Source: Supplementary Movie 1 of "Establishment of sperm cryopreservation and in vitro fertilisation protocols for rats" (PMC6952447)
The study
The authors freeze epididymal sperm from transgenic male rats (SD-Tg(CAG-EGFP), 11–12 weeks old) in a lactose and egg-yolk medium, store it in liquid nitrogen, thaw it, and use it for in vitro fertilisation of rat oocytes alongside fresh sperm.

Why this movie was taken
The text cites it where it describes checking cryopreserved sperm suspensions before insemination. It therefore most likely shows thawed sperm in the fertilisation medium (mHTF; in the protocol a drop covered with paraffin liquid, preincubated for two hours at 37 °C). The caption does not confirm the sample or the exact stage. It is a single view that looks like transmitted light; no fluorescent marker is described for this movie, although the donor strain carries GFP. A black strip at the left is outside the picture. The paper does not name the pale and dark areas or the purple line between them. Magnification, scale, frame interval and playback speed are not given; no clock or scale bar is visible in the frames supplied.

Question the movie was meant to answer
What is the motility of the sperm in the suspension before insemination, and what kind of movement, if any, is seen?

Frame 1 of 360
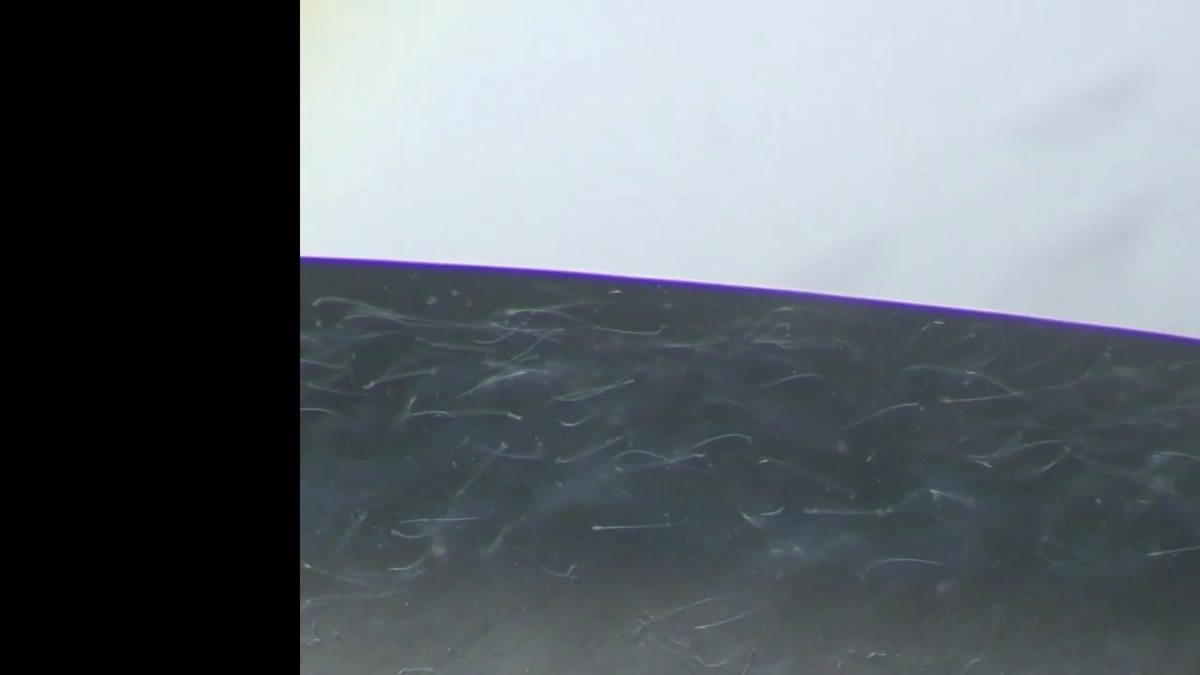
These are most likely thawed rat sperm in a drop of fertilisation medium, with the boundary above them probably the drop's edge against paraffin. Each cell has a small head, hooked in rats, and a very long flagellum. In mammalian sperm generally, dynein motors slide the axoneme's microtubules to bend the tail, using ATP from midpiece mitochondria and from glycolysis along the principal piece. Stiff outer dense fibres make the rat tail hard to bend. Bicarbonate and calcium in such media normally raise cAMP, which sustains beating and promotes capacitation. Freezing threatens this machinery: ice and osmotic stress injure membranes and mitochondria, while egg-yolk lipids and extracellular lactose limit the damage. The movie therefore asks how many cells can still beat, and whether beating moves them forward.

At this moment many sperm are dispersed, mostly as single cells, at several depths, so some are sharp and others hazy. Some tails are almost straight, others hold a smooth arc or shallow S, and many lie roughly along the drop's edge, perhaps aligned by flow or by the boundary. Curved tails could be caught mid-beat or fixed in a rigid bend, and faint doubled outlines could be movement or overlapping cells. One frame cannot establish motility; tails changing shape in later frames would.

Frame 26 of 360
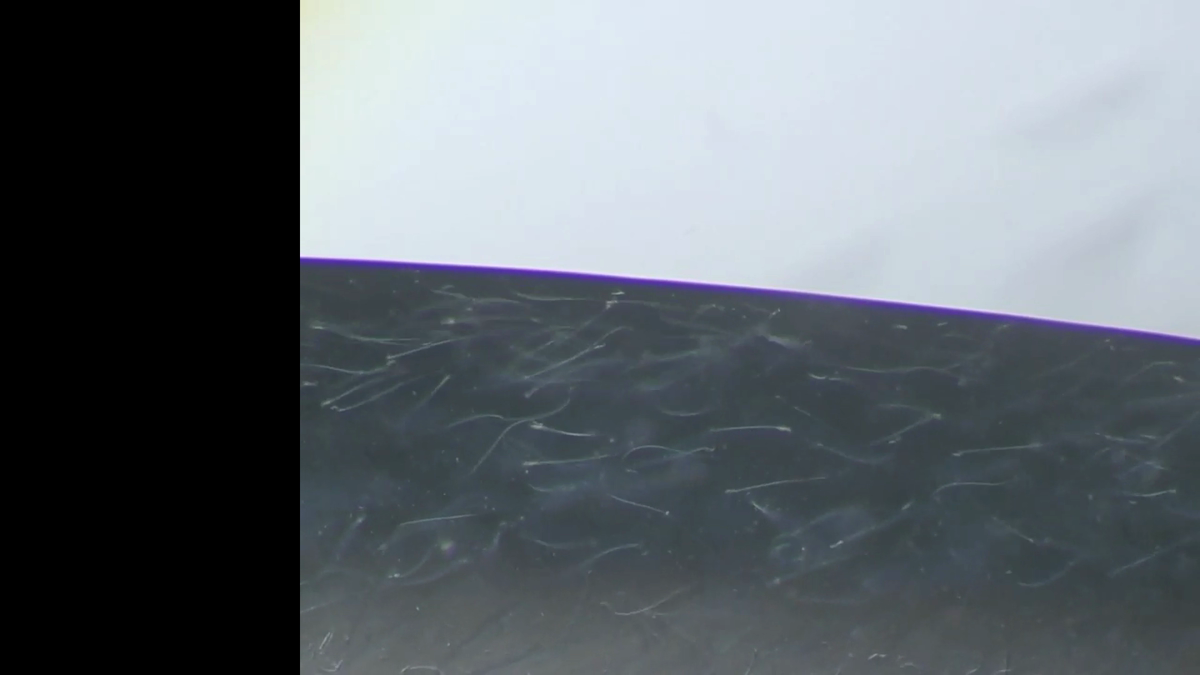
Many of these sperm are motile, and at least some are progressive: their dynein-driven axonemes bend the flagella and push the cells forward. Two sperm low in the drop pass in opposite directions, each advancing head first by roughly three-quarters of its visible tail length while its flagellum alternates between nearly straight and strongly curved. Repeated bending like this implies that the membrane still holds enough ATP and ion balance to power the motor, and if these are thawed cells, that machinery survived freezing.

The population is mixed. A nearby cell keeps an almost straight tail and barely shifts, and another holds an arched segment in place, so these may be stuck, rigid or dead. Their stillness does not itself exclude flow, because a cell stuck to the dish would also stay put. Swimmers going both ways at once, however, cannot be carried by one current, which weakens my earlier idea that flow aligned the tails. Without a known frame interval, I cannot give swimming speed or beat frequency, and nothing here establishes hyperactivation.

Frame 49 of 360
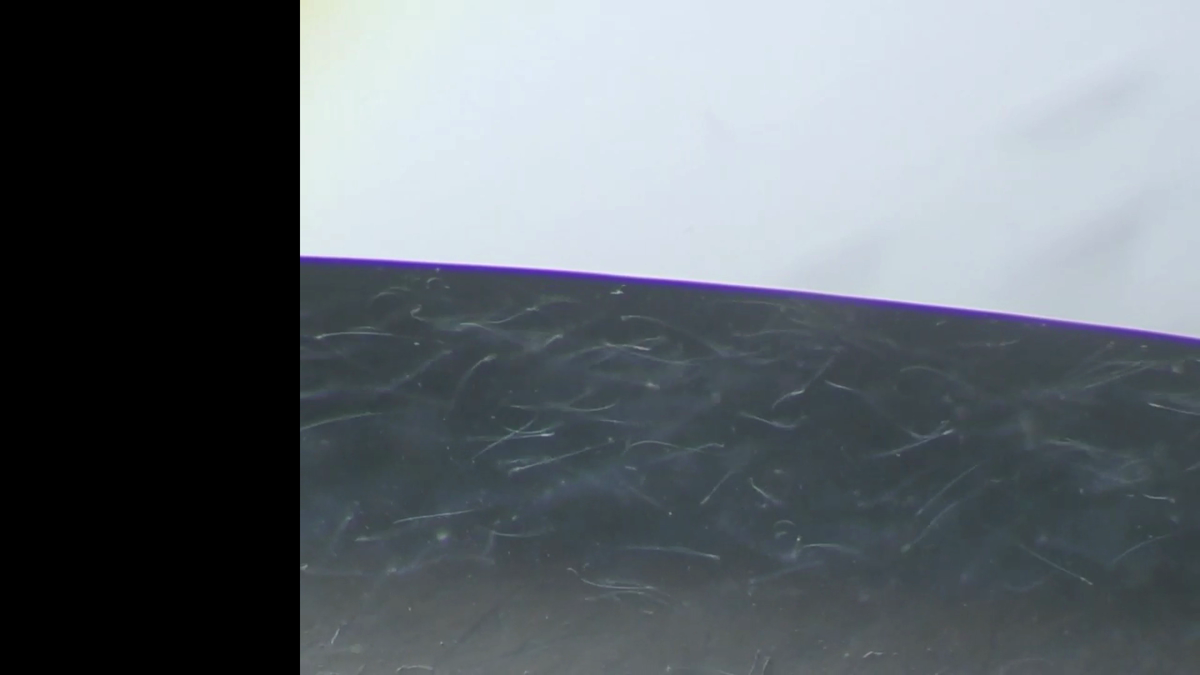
The sperm population keeps beating, but each cell converts its beat into travel differently. The progressive sperm low in the drop, probably one of the two I described before, advances head first by most of a tail length more. Its flagellum passes through opposing arcs and near-straight shapes, as expected if dynein activity switches between sides of the axoneme and bends travel along the tail.

The nearby straight-tailed cell stays straight and only tilts slightly, as an inactive or stuck cell would. A second sperm beats beside one of its ends, and where the two overlap they briefly look like one long tail that bends; when they part, the straight tail is unchanged. The arched cell still holds its place and nearly the same shape. Mid-drop, another body makes two nested arcs in one spot that change only slowly, while neighbouring tails reshape within a frame or two. A coiled or tilted tail is therefore likelier than a cell swimming in a circle. In other sperm studies osmotic stress can cause coiling, but freezing damage here is a guess. Motility thus continues without visible loss over this interval.

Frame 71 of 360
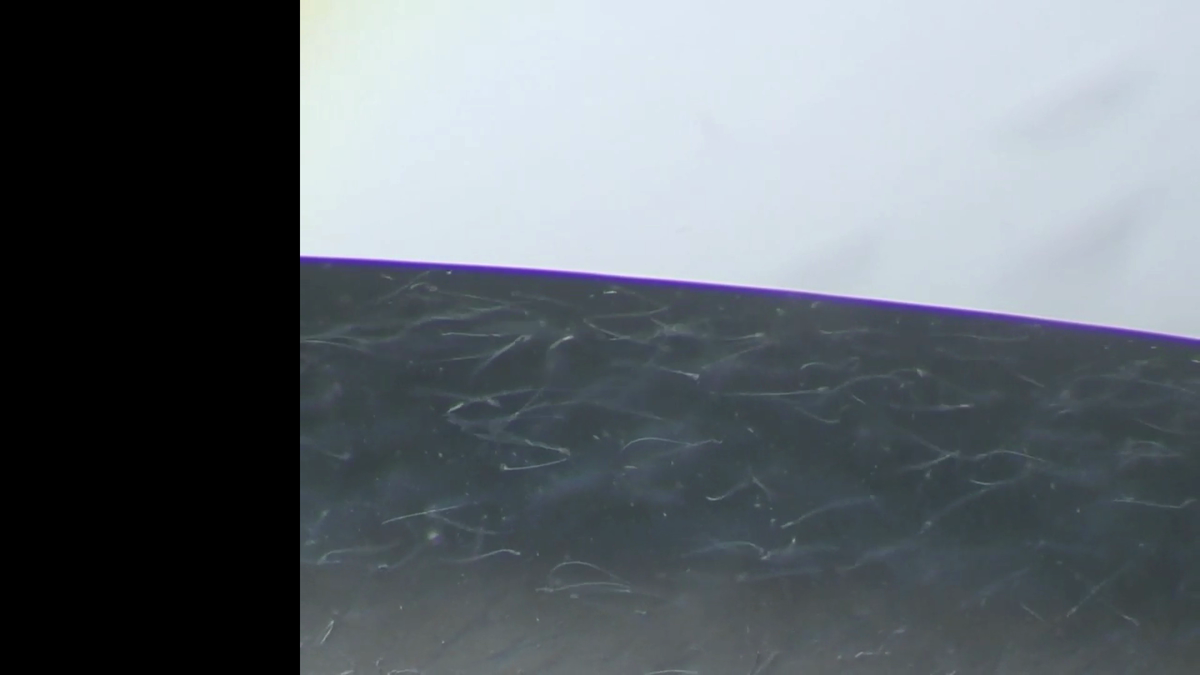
Vigorous flagellar beating continues, and two sperm low in the drop swim side by side. Both heads lead in the same direction and the tails overlap behind, so the pair looks like one profile that repeatedly opens into two lines and closes. They show as two separate outlines at the start of the interval. Each front region alternates between straight and hooked, and the pair advances by roughly a third of a visible tail length. In mouse sperm studies, cells can attach loosely in twos and threes and swim together (PMC4354980); whether these two are joined or merely neighbours cannot be seen. Nearby, another sperm advances head first the opposite way by about a third of its visible tail length as its tail flexes, so its bends also generate net thrust.

The arched cell keeps its shape and place throughout, which favours a non-beating flagellum, whether from failed energy supply, damage or death. The straight-tailed cell also stays straight. The nested arcs last most of the interval but are gone by the end, so that body may have moved or left focus.

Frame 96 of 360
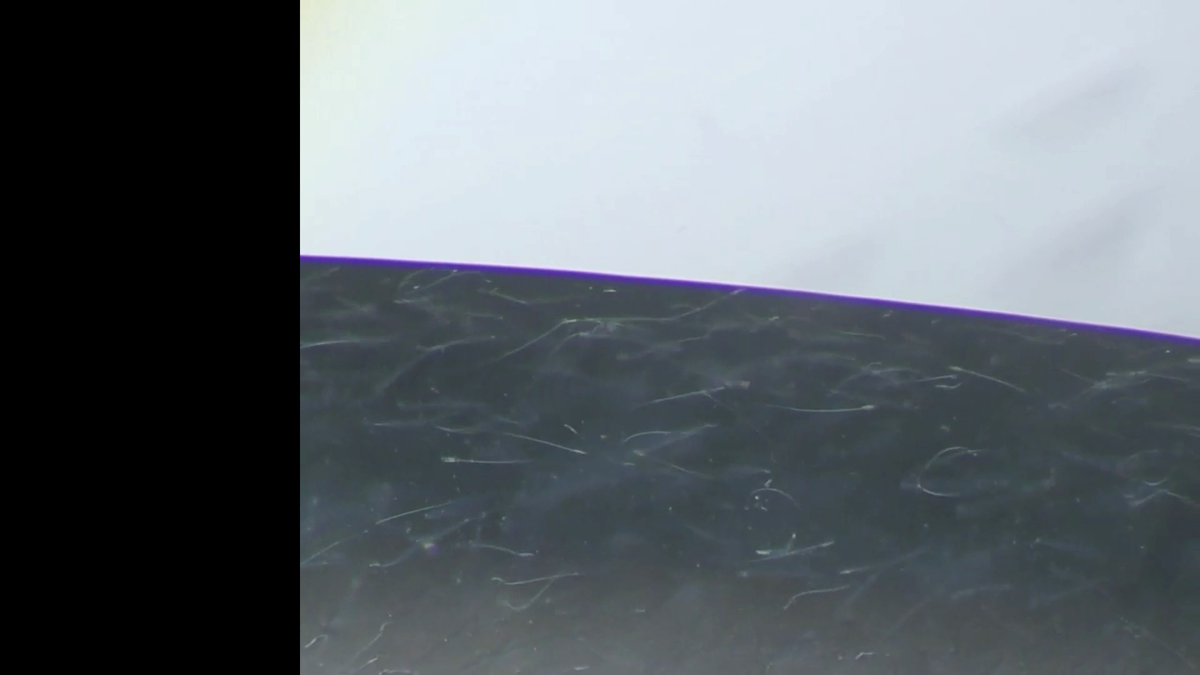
Strong bending and forward progress appear together in the two sperm swimming side by side low in the drop. Their heads advance by roughly half the visible tail length, and two separate front ends stay visible in most frames while the tails meet behind. The repeated opening and closing is therefore two flagella bending independently, not one wide beat. Each front hooks and straightens in turn. A sperm cannot coast at this scale, so sustained advance probably needs bends that travel along the tail, rather than a simple back-and-forth flap.

The neighbouring sperm moves the opposite way by only about a fifth of its visible tail length, still alternating between arched and straight. Such opposed, unequal movements point to self-propulsion rather than drift. The arched and straight-tailed cells keep their shapes and places, so a stationary fraction persists. Wide bends alone do not establish hyperactivation; speed and path cannot be measured here.

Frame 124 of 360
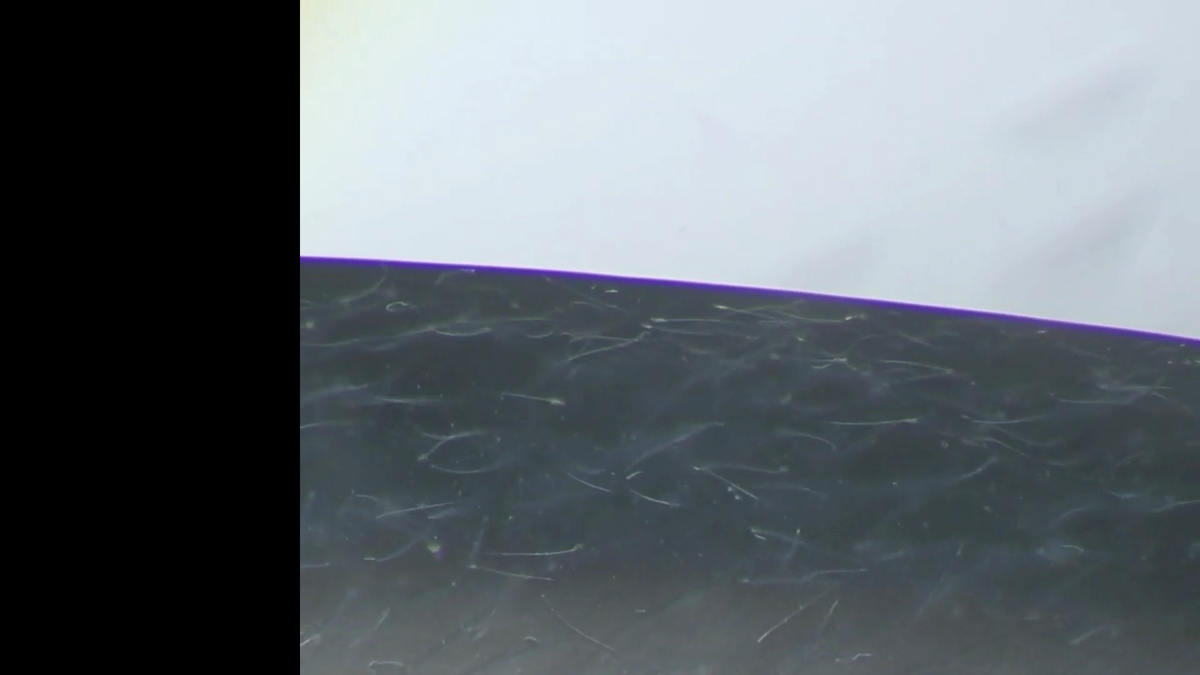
The motile sperm keep beating, and two low in the drop pass each other in opposite directions. One advances head first by about half its visible tail length while its flagellum changes repeatedly between nearly straight and strongly hooked. The other, probably one of the side-by-side pair, shifts the opposite way by only about a quarter. In sperm generally, thrust arises because a slender tail meets more drag sideways than lengthwise, so travelling bends push fluid backward with much slip. That slip may explain why such large shape changes buy modest progress here.

The straight-tailed cell between them and the drop's edge neither bends nor moves, as an inactive or stuck cell would. Close to the edge, a small loop recurs in one place, sometimes open and sometimes a tight ring. It is probably a coiled flagellum, perhaps weakly active, though rotation or focus could also alter its outline. Elsewhere, cells are replaced too quickly to follow individually, consistent with widespread motility but not enough to measure the motile fraction.

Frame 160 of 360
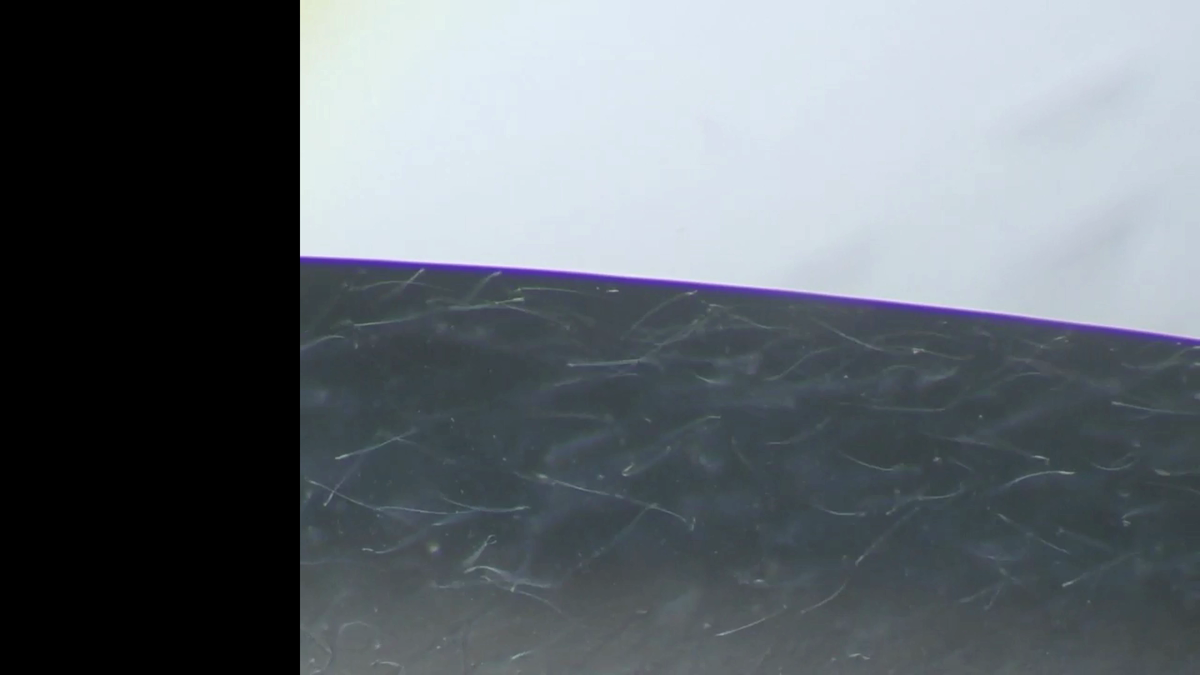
The sperm suspension still beats without visible loss, and cells that stay put now include active ones as well as inactive ones. Beneath the round speck low in the drop, probably the sperm that was shifting slowly before now keeps its head within about a third of a tail length while its flagellum alternates between nearly straight and arched. Its axoneme therefore appears to be working, and its head is probably tethered, perhaps to the dish or to the inert body beside it. That body, at first a hazy upright rod, sharpens late in the interval into a short profile bent at one end. It probably tips into focus passively, stirred by the beating beside it. Another short, hooked profile nearer mid-drop keeps its place and shape, as an inactive cell would, although one still interval is no proof of death.

Mid-drop, a paired profile shifts over half a visible tail length, then shows two separate leading ends, so two neighbouring sperm are likelier than one wide-beating cell there too. The loop near the edge is lost partway through; uncoiling, departure or defocus could explain it. Most tails still lie roughly along the drop's edge.

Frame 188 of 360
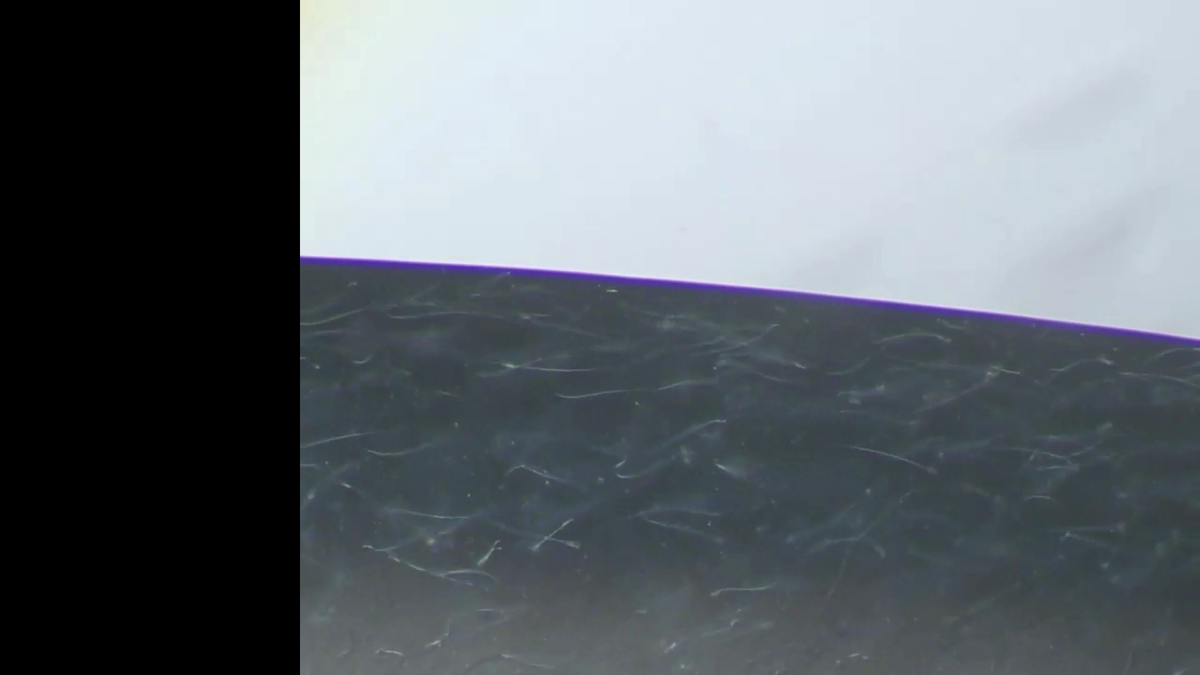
The suspension stays motile, with self-propelling sperm beside cells that move only in place. Low in the drop, one sperm advances by roughly two-thirds of its visible tail length, though neighbours cross it on the way. Its flagellum stays nearly straight for much of the way, then arches strongly as travel continues, so net thrust does not require an obvious wide bend at every sampled moment.

Nearer mid-drop, the short hooked profile that had looked inert opens gradually from a tight hook into a broad U, the rest of the cell keeping its place and slant. A held sperm whose axoneme still bends over a short region at the front would look like this, although rolling or stirring by neighbours could contribute. The small hooked profile beside the round speck stays inert. The flagellum beneath the speck cannot be followed continuously, which weakens my tethering interpretation. Most tails lie roughly along the drop's edge, as before.

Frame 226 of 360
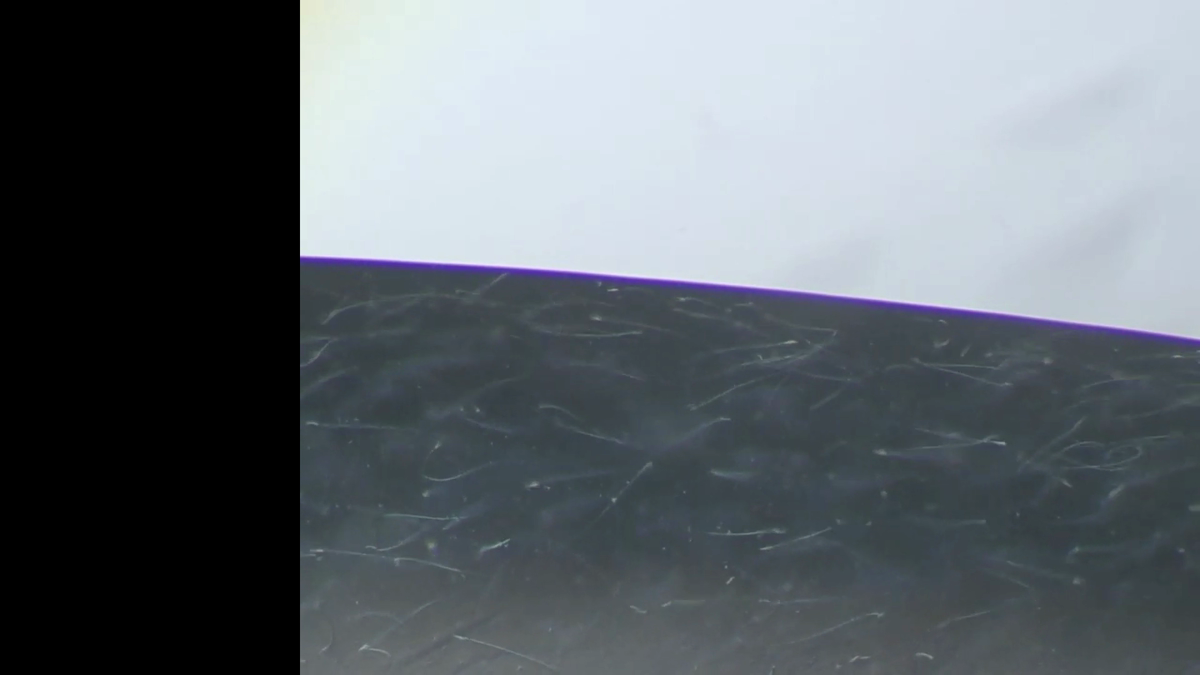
The suspension stays motile, and one sperm appears to change from held to progressive. The hooked sperm near mid-drop unfolds its bent front around frames 193 and 194, then swims off head first, gaining about four-fifths of its visible tail length by the end of the interval. It had kept its place for some 70 frames, so stillness there meant neither death nor a failed axoneme. The tail lies along the same line before and after the front unfolds, which favours one cell over a neighbour arriving by chance. In mouse sperm, attachment to a surface can be reversible, and a tethered cell can detach spontaneously and swim freely (PMC4354980). Whether this head was stuck, or the hook itself spoiled the thrust, cannot be seen.

Steering shows too. Low in the drop, another sperm first lies at a shallow angle to the edge, then advances head first by roughly two-thirds of its visible tail length while swinging toward the edge. Asymmetric bending, or a nearby surface or neighbour, could produce that turn. The straight-tailed cell beside the round speck remains inert. The small hooked profile there slowly rotates in place without repeated bending, so stirring is a sufficient explanation. A large open loop late in the interval could be one strongly bent tail or overlapping cells, so it does not establish hyperactivation.

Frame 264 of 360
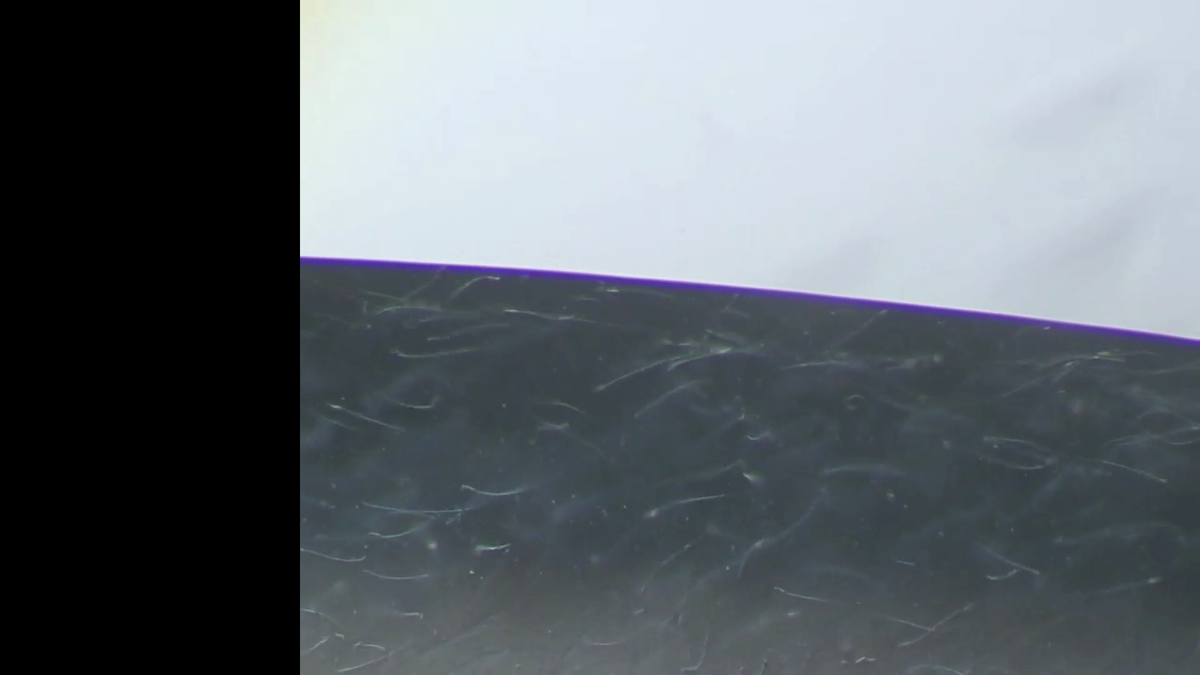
The suspension stays motile, and these sperm move through depth as well as across the drop. The sperm that left its held position keeps going, advancing head first by roughly 80% of its visible tail length. Its front hooks and straightens on the way, and the whole cell turns hazy and then sharp again. It has probably dipped out of the focal plane and returned, which a single hazy view would have suggested was a departure. In other sperm studies, cells often roll and beat out of plane, so gentle visible curvature need not mean weak beating.

Mid-drop, a bright-headed sperm shows a long line behind its head that is soon reduced to a small fan, most likely because the flagellum tilts out of focus; actual shortening is implausible. It also slides tail first by about a third of a tail length before settling. Flagellar thrust would push it the other way, so local drift or a pull from stirring acts on inactive cells here. Lower in the drop, another cell keeps its position with an almost straight tail, as an inactive or stuck cell would.

The large open loop does not persist, which favours a passing bend or overlap over a coiled tail. The small hooked profile beside the round speck only changes tilt in place.

